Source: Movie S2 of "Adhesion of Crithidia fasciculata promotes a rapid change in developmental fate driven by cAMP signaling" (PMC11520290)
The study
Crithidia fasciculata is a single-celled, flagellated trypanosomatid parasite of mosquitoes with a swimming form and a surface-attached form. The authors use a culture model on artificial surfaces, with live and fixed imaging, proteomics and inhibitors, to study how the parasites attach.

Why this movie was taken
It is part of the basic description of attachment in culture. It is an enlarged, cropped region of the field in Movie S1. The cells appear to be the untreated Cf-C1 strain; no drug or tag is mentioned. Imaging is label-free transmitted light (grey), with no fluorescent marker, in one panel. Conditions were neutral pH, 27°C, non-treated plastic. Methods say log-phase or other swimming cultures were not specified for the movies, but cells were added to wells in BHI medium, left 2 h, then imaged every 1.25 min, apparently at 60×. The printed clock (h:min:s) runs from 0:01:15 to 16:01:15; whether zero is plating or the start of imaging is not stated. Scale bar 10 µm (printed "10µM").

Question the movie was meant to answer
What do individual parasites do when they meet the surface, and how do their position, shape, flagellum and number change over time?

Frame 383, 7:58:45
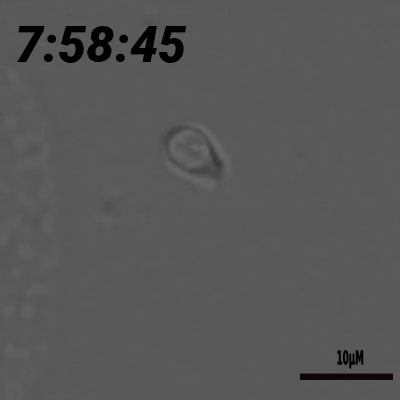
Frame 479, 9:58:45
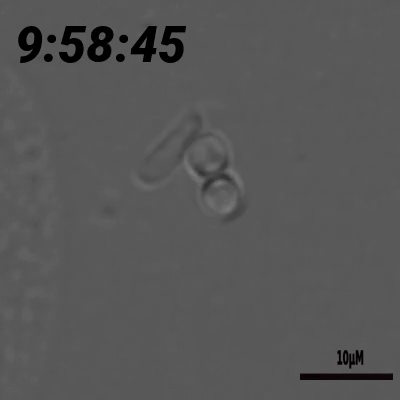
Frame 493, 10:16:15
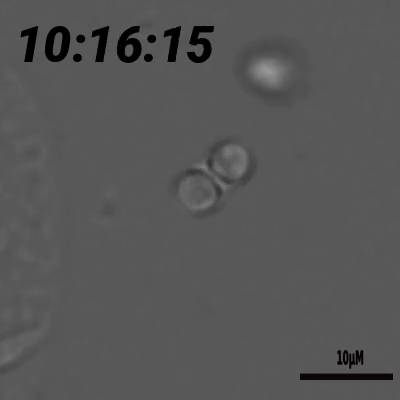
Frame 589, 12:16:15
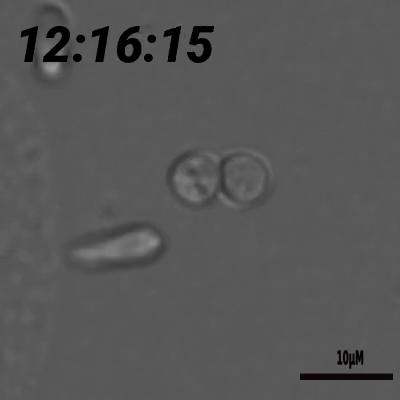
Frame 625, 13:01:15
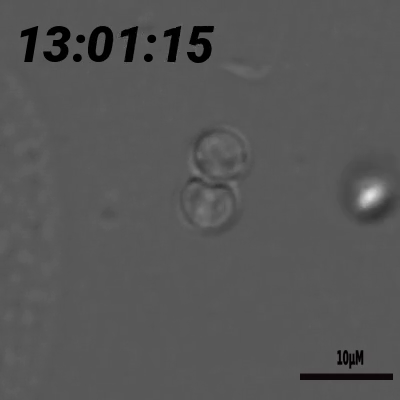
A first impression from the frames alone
An anchored pair makes about three full turns in one direction, then reverses and stops. Seen: from 9:21:15 to 11:26:15 the pair's axis turns with no backward step between views, roughly 9 degrees per minute, while its midpoint stays within about 1 µm. It then turns back by about 215 degrees by about 12:03, goes forward again and stops near 12:13. The lone founder, by contrast, swung with frequent large reversals. Inference: the hold behaves like a small swivel or slipping contact, not a rigid plaque, and a residual beating flagellum could supply the torque. Flow and bumping swimmers remain possible, and 2.5 min sampling could alias faster turning. A hemidesmosome-like attachment would not obviously be expected to allow several net turns.

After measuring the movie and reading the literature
Stuck parasite pair slowly turns three times
In one filmed case, a pair of Crithidia cells stuck to plastic slowly turned about three full circles in one direction over two hours while staying in place, then turned partly back; what drove it is unknown.

First, what the evidence lacks. The cause of the turning cannot be tested from these movies: no flagellum beat, plaque or axoneme is visible, and there is one recording. Sustained rotation was seen in 1 of 3 pairs.

Crithidia haptomonads hold the surface by a dense plaque at the tip of a shortened flagellum. Here a founder rounds up, divides, and leaves two round daughters held at one place. The question is whether that pair truly turns round and round.

It does. A two-disc fit gives an anticlockwise turn of 1045° from 9:26 to 11:26 in 48 steps, none backward, at 8.7° per minute. The midpoint varies by only about 0.3 µm (SD). The pair then turns back 195°, comes forward 110°, and pauses for about twenty minutes before drifting on. The daughters look alike, so half-turn errors were tested by brightness: the followed cell stays the brighter or dimmer one in 61 of 61 frames from 503 to 623, though in only 19 of 25 frames before that. Earlier turning rests on small continuous steps.

Two other pairs in Movie S1 do not repeat a three-turn run. The top pair makes about one clockwise turn, read by eye, while swimmers touch it. The upper pair's axis path suggests 445°, but its cell identity flips midway, so I withdraw that as a full turn. A larger rosette only rocked. Directions differ, so there is no common handedness.

Flow or stage rotation is unlikely: over 593-629 the main pair went forward 90° while the upper went back 250°, and steps do not correlate (-0.13). Swimmers do not explain the main run simply: steps were 22.7° with one nearby and 20.8° without. Contacts between frames are invisible.

The proposed 'small swivel' needs correcting. A freely swivelling pair should jiggle by about 63° per interval by a rough estimate; the scatter is 11°. The hold is stiff, damped or compliant. Persistent swinging on such a tether is the best account, and undriven persistent swinging remains a serious alternative. A rigid plaque is not excluded: the micrographs show an enlarged, axoneme-free flagellar tip above it, where twist might lie, or one daughter may hold on only through its sister.

The paper does not report this. Its legend notes independent movement of body and flagellum only until the founder is round at 8:40; Figs 1, 3 and 4 do not show rotation. The nearest other study, PMC6687205, filmed rosettes and reports division and departure; I could not view its movies. What is new is one well-measured case, cause open.

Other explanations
1. Bulk flow, convection or stage rotation (about 0.05). Against: over 517-549 the main pair went +335° and the upper pair -45°; over 551-563, where the upper pair's identity holds (7 of 7 frames), main -100° and upper +165°; over 593-629 (16 of 19 frames) main +90° and upper -250°. Step correlation -0.13 over 57 steps, 17 same-sign and 29 opposite. The larger rosette did not turn. A local vortex is not excluded.
2. Pushing by swimmers (about 0.2). For: contacts are frequent, and occur during the top pair's turn. Against, main pair only: step with swimmer near 22.7° (24 steps), without 20.8° (24); 48 steps without reversal is not what random bumps give. Swimmers between frames are unseen.
3. Persistent random swinging with no rotary drive (about 0.35, overlaps with the best explanation). For: neighbouring steps share sign 86% of the time (main) and 80% (upper, axis path); all pairs reverse, with no shared direction. At 86% a 47-transition run has chance about 0.001 per run, but the persistence comes from the same data.
4. Wind-up and recoil of twisted flagella (about 0.1). Against: first half +570°, second +475°, so only slight slowing; 195° of over 1000° was returned.
5. Sampling alias (about 0.03).
6. Cell growth or reshaping steering the pair (about 0.05); untested.

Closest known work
Nearest opened: PMC11520290 (source): independent movement of body and flagellum before the founder rounds; plaque structure. New here: repeated in-place turning of one pair after the first attached division, with its rate and reversal.
PMC6687205 (opened by search terms and section): rosettes of C. fasciculata filmed every 2-2.5 min; division and departure. No rotation in the passages read; its movies were not available here and may show the same.
PMC10195081 (search terms): Leishmania haptomonad-like 'cell body rotating from lying parallel to the surface to being upright' is a tilt, not in-plane turning. The short haptomonad axoneme keeps dynein arms, which makes residual beating possible.
PMC11322530 (search terms): adhesion starting point stays fixed in Leishmania; no turning in returned passages.
PMC10734937 (review, search terms): no pivoting in returned passages.
PMC10128032 (abstract only): short T. cruzi amastigote flagellum beats.
PMC7595685 (abstract only): asymmetric beating rotates swimming Leishmania, not attached cells.

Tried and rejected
A first narrow two-disc search failed at frame 485 where a swimmer touched the pair; checks replaced it. Upper-pair fits in checks were off-centre and replaced by; frames 559, 577 and those after about 655 remain poor. My first reading, that the upper pair repeats a full turn, was withdrawn after the identity test in a check went against it. The upper-pair totals over 549-577 (+280°) and 551-591 (+445°), and the correlation in a check, are axis-path values and carry that doubt. Top-pair automatic angles were discarded; only an eye reading is used. Founder tip direction was discarded for 180° flips. The lower-right group was out of crop or elongated and not used.

